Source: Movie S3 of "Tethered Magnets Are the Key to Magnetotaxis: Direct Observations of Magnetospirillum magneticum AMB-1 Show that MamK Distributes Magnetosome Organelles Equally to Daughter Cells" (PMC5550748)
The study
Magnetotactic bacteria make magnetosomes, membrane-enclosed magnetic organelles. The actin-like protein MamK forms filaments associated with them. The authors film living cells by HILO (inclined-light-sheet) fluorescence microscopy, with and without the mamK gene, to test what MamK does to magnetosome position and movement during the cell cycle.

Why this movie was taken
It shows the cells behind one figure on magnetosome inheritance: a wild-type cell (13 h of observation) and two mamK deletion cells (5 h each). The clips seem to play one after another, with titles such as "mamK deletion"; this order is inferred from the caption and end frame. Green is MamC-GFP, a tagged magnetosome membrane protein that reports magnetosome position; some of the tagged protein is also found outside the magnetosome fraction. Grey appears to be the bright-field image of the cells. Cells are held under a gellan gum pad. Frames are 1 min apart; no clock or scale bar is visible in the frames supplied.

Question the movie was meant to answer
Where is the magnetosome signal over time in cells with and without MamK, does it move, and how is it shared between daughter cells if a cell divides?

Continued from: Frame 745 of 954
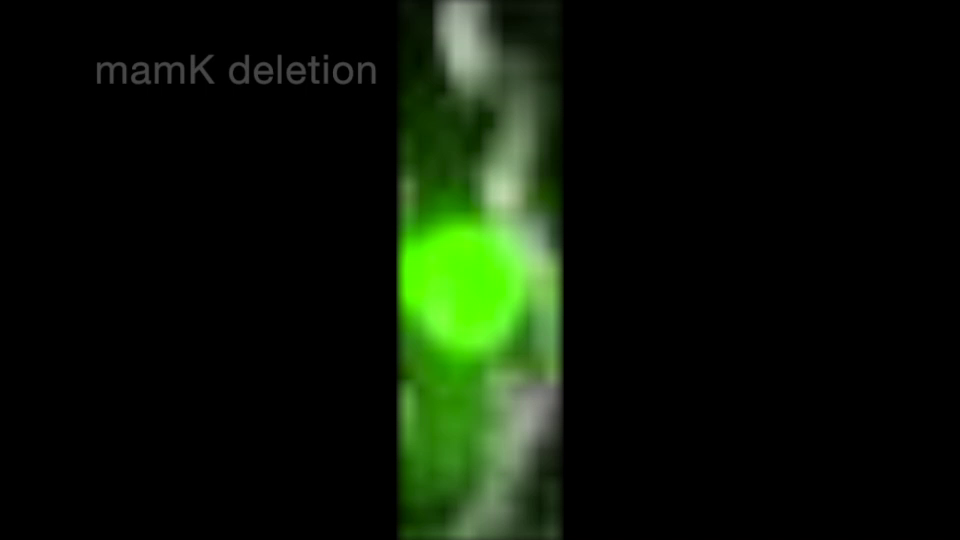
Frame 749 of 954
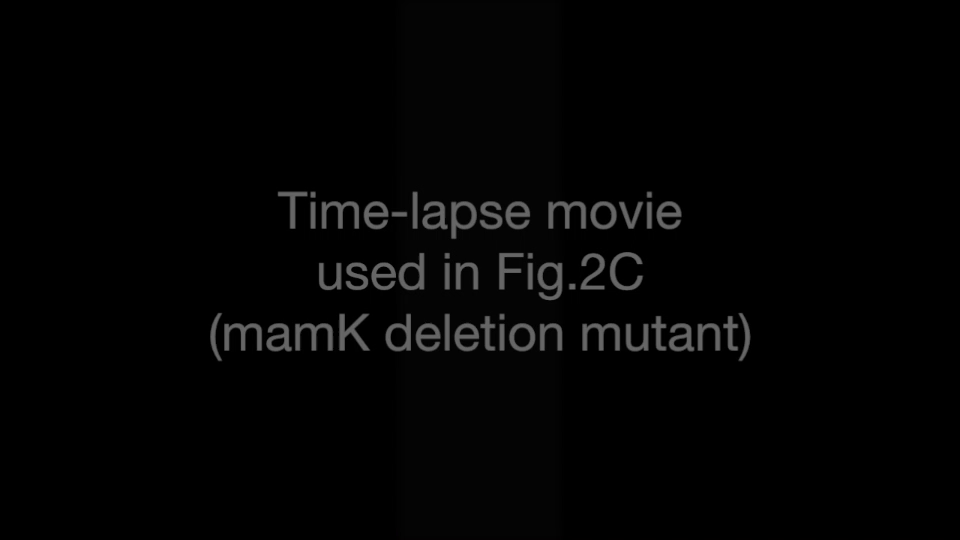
The first mamK deletion cell leaves the record with its bright MamC-GFP still in one compact patch and no separated daughters, so how it shares its magnetosomes stays unresolved. The new title announces a second mutant, the Fig. 2C cell, which is not yet visible. Because this title comes only now, the earlier jump lay within the Fig. 2B clip, which makes a switch to the second mutant at that point unlikely.

The second cell tests whether one restrained clump is typical without MamK or just one outcome. If magnetic attraction and bulk hold the clump, another compact, slow patch would fit. If membrane attachment merely slows the organelles, several patches might shift, merge or separate. Movement relative to the cell's own outline would be the clearest sign that MamK normally anchors them, whereas one-sided inheritance could arise from clumping alone.

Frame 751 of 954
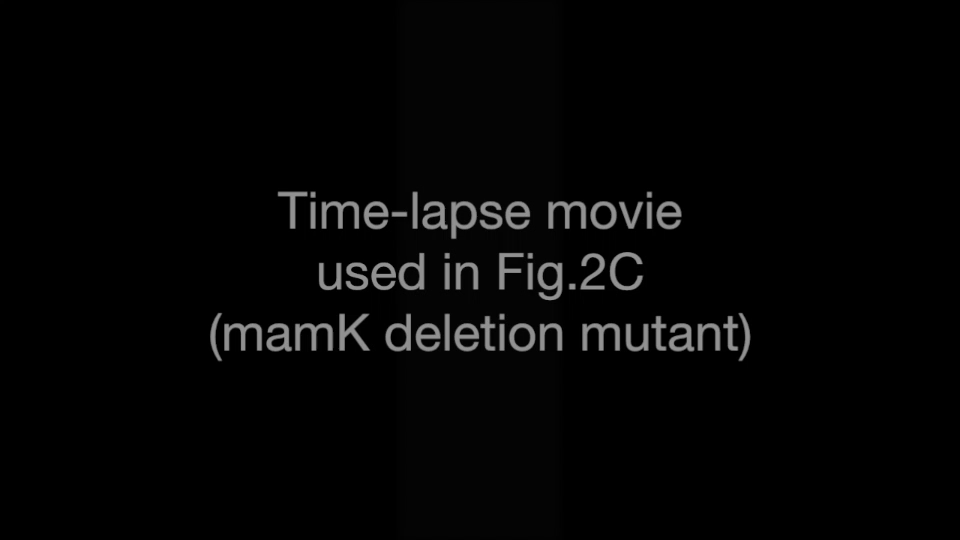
The second mamK deletion cell is still not visible; only its title has brightened, so neither its MamC-GFP nor its outline can be judged, and these two frames add no time to its life. The question from the first mutant therefore stands: whether magnetosomes lacking MamK typically gather into one slow clump, or also scatter and move along the cell.

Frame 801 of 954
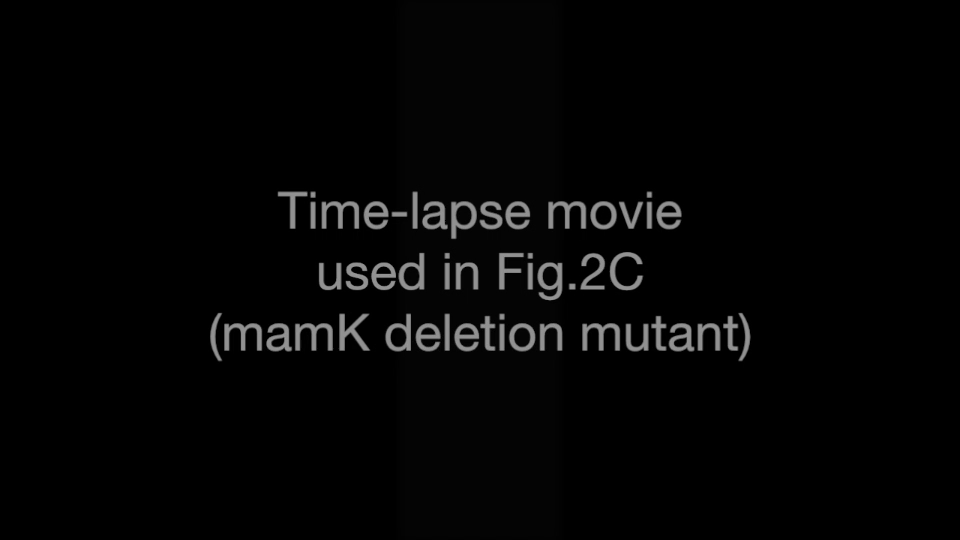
The second mamK deletion cell has still not appeared: only its title brightens and dims again, so nothing is yet known about where its magnetosomes lie, and the interval adds no time to its life.

The observation windows limit what this cell can show. Each mutant was followed for 5 h against 13 h for the wild type, and magnetospirilla typically need several hours per division in culture, so 5 h may cover only part of a cell cycle. If no daughters form, that would not mean that losing MamK blocks division; it may only reflect how far through the cycle the cell was at the start. Movement is the better test here, because unanchored magnetosomes should change position relative to the poles well within 5 h, whether or not the cell divides. About 150 movie frames remain, so if they span the whole 5 h, each step is nearer 2 min and brief excursions could be missed.

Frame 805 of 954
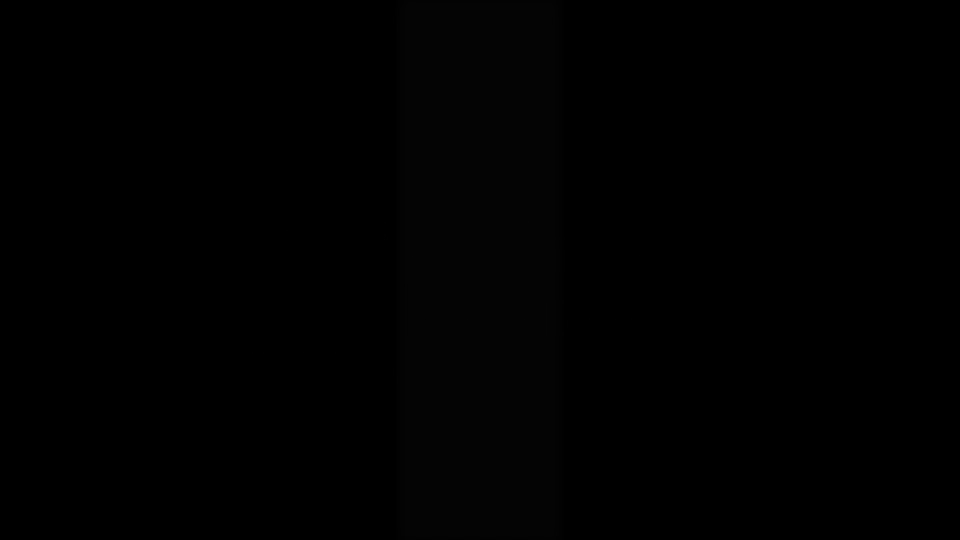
The second mamK deletion cell remains unseen: its title has now gone, leaving only a faint, even panel with no cell outline or MamC-GFP pattern even when brightened. This blank says nothing about whether the cell holds magnetosomes or has lost its signal, and it adds no time to the cell's life.

The first image of this cell will need a careful baseline, because the first mutant's jump in outline and brightness showed how easily a focus change or cut can pass for biology. Magnetosome movement without MamK would be most convincing if MamC-GFP changed its distance from both poles over several successive images while the spiral outline stayed put.

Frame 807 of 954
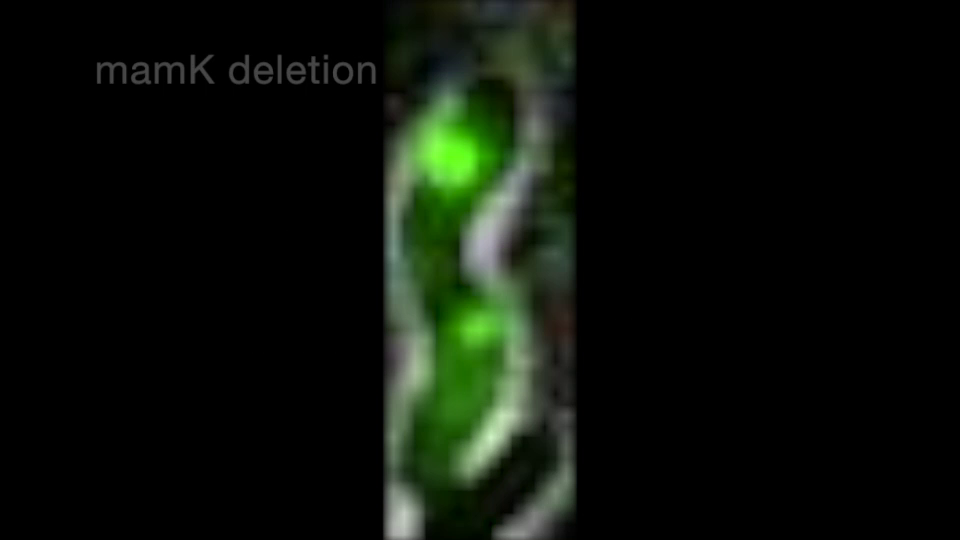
The second mamK deletion cell splits its bright MamC-GFP between two separate patches, so a single clump is not the only arrangement without MamK. A large, bright patch lies near one pole, and a smaller, dimmer one sits near midcell, on the opposite side of the spiral body. The stretch between them has no bright line, unlike the elongated wild-type array. Magnetosomes may have gathered into groups too far apart to attract each other strongly, though the dim patch could also be a small group or a tagged-protein aggregate. The haze between the small patch and the far pole is probably MamC-GFP outside magnetosomes.

The deep indentation between the patches is on one side only, which fits a helical bend better than septation. The far pole is hard to place because a dark body adjoins it, perhaps a neighbour. This is only a baseline: movement would show as a changing distance between the patches, a measure less sensitive to whole-cell drift.

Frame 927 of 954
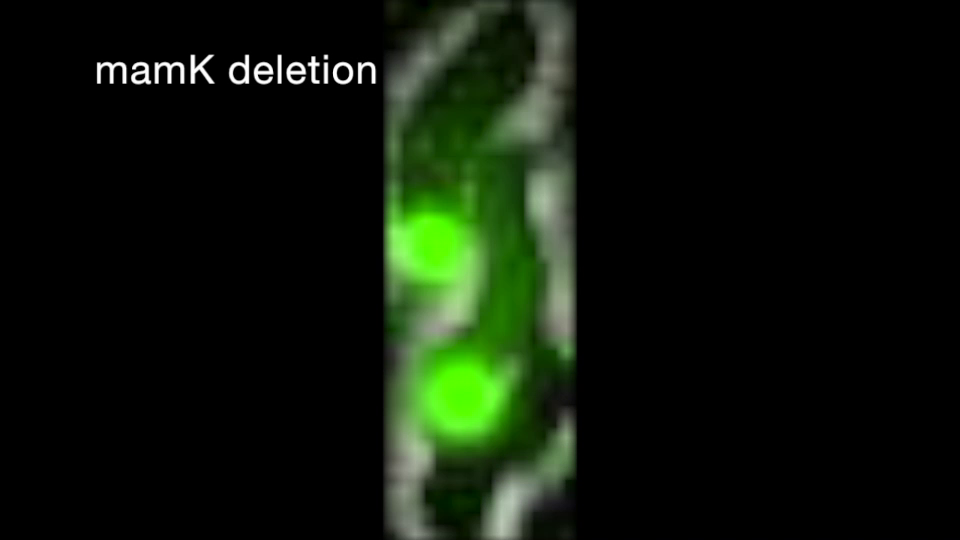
The magnetosome groups in the second mamK deletion cell do not hold their places. The clearest movement comes early, at about frames 823-835: the midcell group slides roughly a quarter of the cell's length toward the far pole, passing through intermediate positions, and the spacing between the groups grows by half. The cell's side wall keeps its shape meanwhile, so whole-cell drift or roll does not explain it. The other group also moves farther from its own pole over these images, partly as the cell end extends. Without MamK, loosely held groups could slide along the membrane, perhaps by diffusion.

At frame 845 the outline, the spacing and the brightness all change within one step: the groups suddenly look much closer and both become bright. That is more likely a roll, a refocus or a cut than a biological event, so the narrowing across it is not safe evidence of approach. Afterwards the spacing fluctuates without a lasting trend. The groups neither merge nor spread into a line, and their changing MamC-GFP brightness more probably reflects depth than organelle exchange.

Compared with the wild-type array, the early slide supports MamK limiting movement. The offset indentations show no clear septum, so inheritance remains unresolved.

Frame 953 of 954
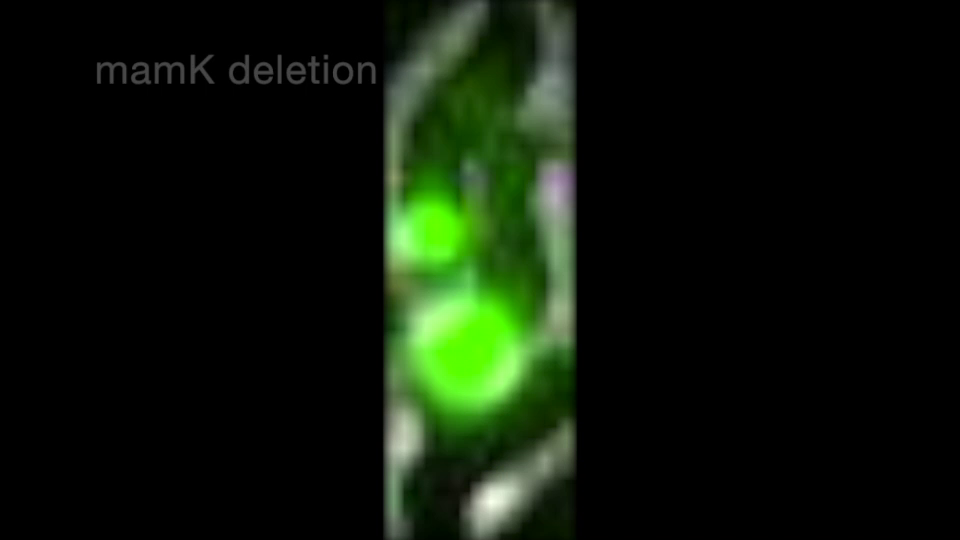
Without MamK, one magnetosome group in the second mutant can still change place relative to the other. Early in the interval, the patch farther into the cell moves toward its partner, which barely shifts. The distance between them shrinks by nearly a quarter, about half of it in a single step near frame 935 and the rest more slowly, and then stays roughly steady. A loosely held group could slip along the membrane this way, perhaps helped by magnetic attraction, yet the two still look separate at the end. The outline shifts a little as well, so a roll or refocus could account for part of it. The MamC-GFP difference between the patches at the end more likely reflects depth than organelle exchange.

The record closes with no clear septum, so this cell's inheritance remains unseen. Together, the wild type kept an extended array that was apparently split at division, whereas the mutants showed compact groups, one mostly restrained and one shifting. That supports MamK spreading and steadying magnetosomes, but three cells cannot establish how evenly daughters share them.

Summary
Magnetosomes act as a compass when held in line, and MamK filaments are thought to help hold them. The movie has no clock, so I give movie frames; the clips are said to cover 13 h (wild type) and 5 h (each mutant).

The wild-type cell kept MamC-GFP along its axis while its length stayed constant (61–181) and then grew by about 14% (by 421), with only local changes in spacing. By 537 it had kinked and apparently begun dividing through a gap in the array, leaving signal on both sides.

The first mamK deletion cell held one large compact patch near midcell (599–745), with small spots appearing only briefly. A waist seemed to form by 653, but an abrupt break in the recording at 655 makes that division insecure. The second mutant (807–953) held two patches; one slid about a quarter of the cell's length (823–835). A similar break at 845 limits comparison across it.

MamK therefore probably helps spread and steady magnetosomes, so that a midcell cut leaves organelles on both sides.

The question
Partly answered. With MamK, the signal is an extended axial array that keeps its place as the cell grows (61–421) and appears split, perhaps unequally, between prospective daughters (537). No later move to the new midcells was seen, in line with later work describing AMB-1 chains as stationary through the cell cycle (PMC9512821). Without MamK, the signal is compact: one patch that mostly stayed put (599–745), or two that moved relative to each other (807–953). The slide at 823–835 happened while the cell's side wall kept its shape; later shifts could be partly cell roll or refocusing. Mutant inheritance is unanswered: the one-sided patch at 653 suggests unequal sharing, but no daughters separated. One wild-type and two mutant cells cannot show how typical these patterns are, and no complemented mutant was shown.

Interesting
1. The wild-type MamC-GFP seems to follow the inner side of the cell's bends (61–301). In AMB-1, McaA marks this curved membrane and, with McaB, positions magnetosomes, whereas losing mamY does not disturb the chain (PMC9512821). Confidence: low to moderate, because tilt matters. Test: three-dimensional imaging with a membrane dye, with and without mcaA.

2. In the wild-type cell, the MamC-GFP link at midcell faded (deepest at about 440–450) before the kink sharpened and the outline was interrupted (by 537). Magnetosomes might be cleared from the septum first, or bending might help pry the magnetic chain apart. Confidence: moderate for the order, low for the cause. Test: image FtsZ with MamC-GFP, comparing cells grown with and without iron to remove magnetic attraction.

3. The second mutant's patches moved independently (823–835) and later drew nearly a quarter closer without merging (927–953). Membrane attachment might limit clumping, as might the remaining MamK-like protein, which probably forms the filaments still found in this mutant (PMC2818848). Confidence: low, since roll could mimic the approach and either patch could be a protein aggregate. Test: correlative electron tomography, and tracking in a mutant lacking both actin-like proteins.

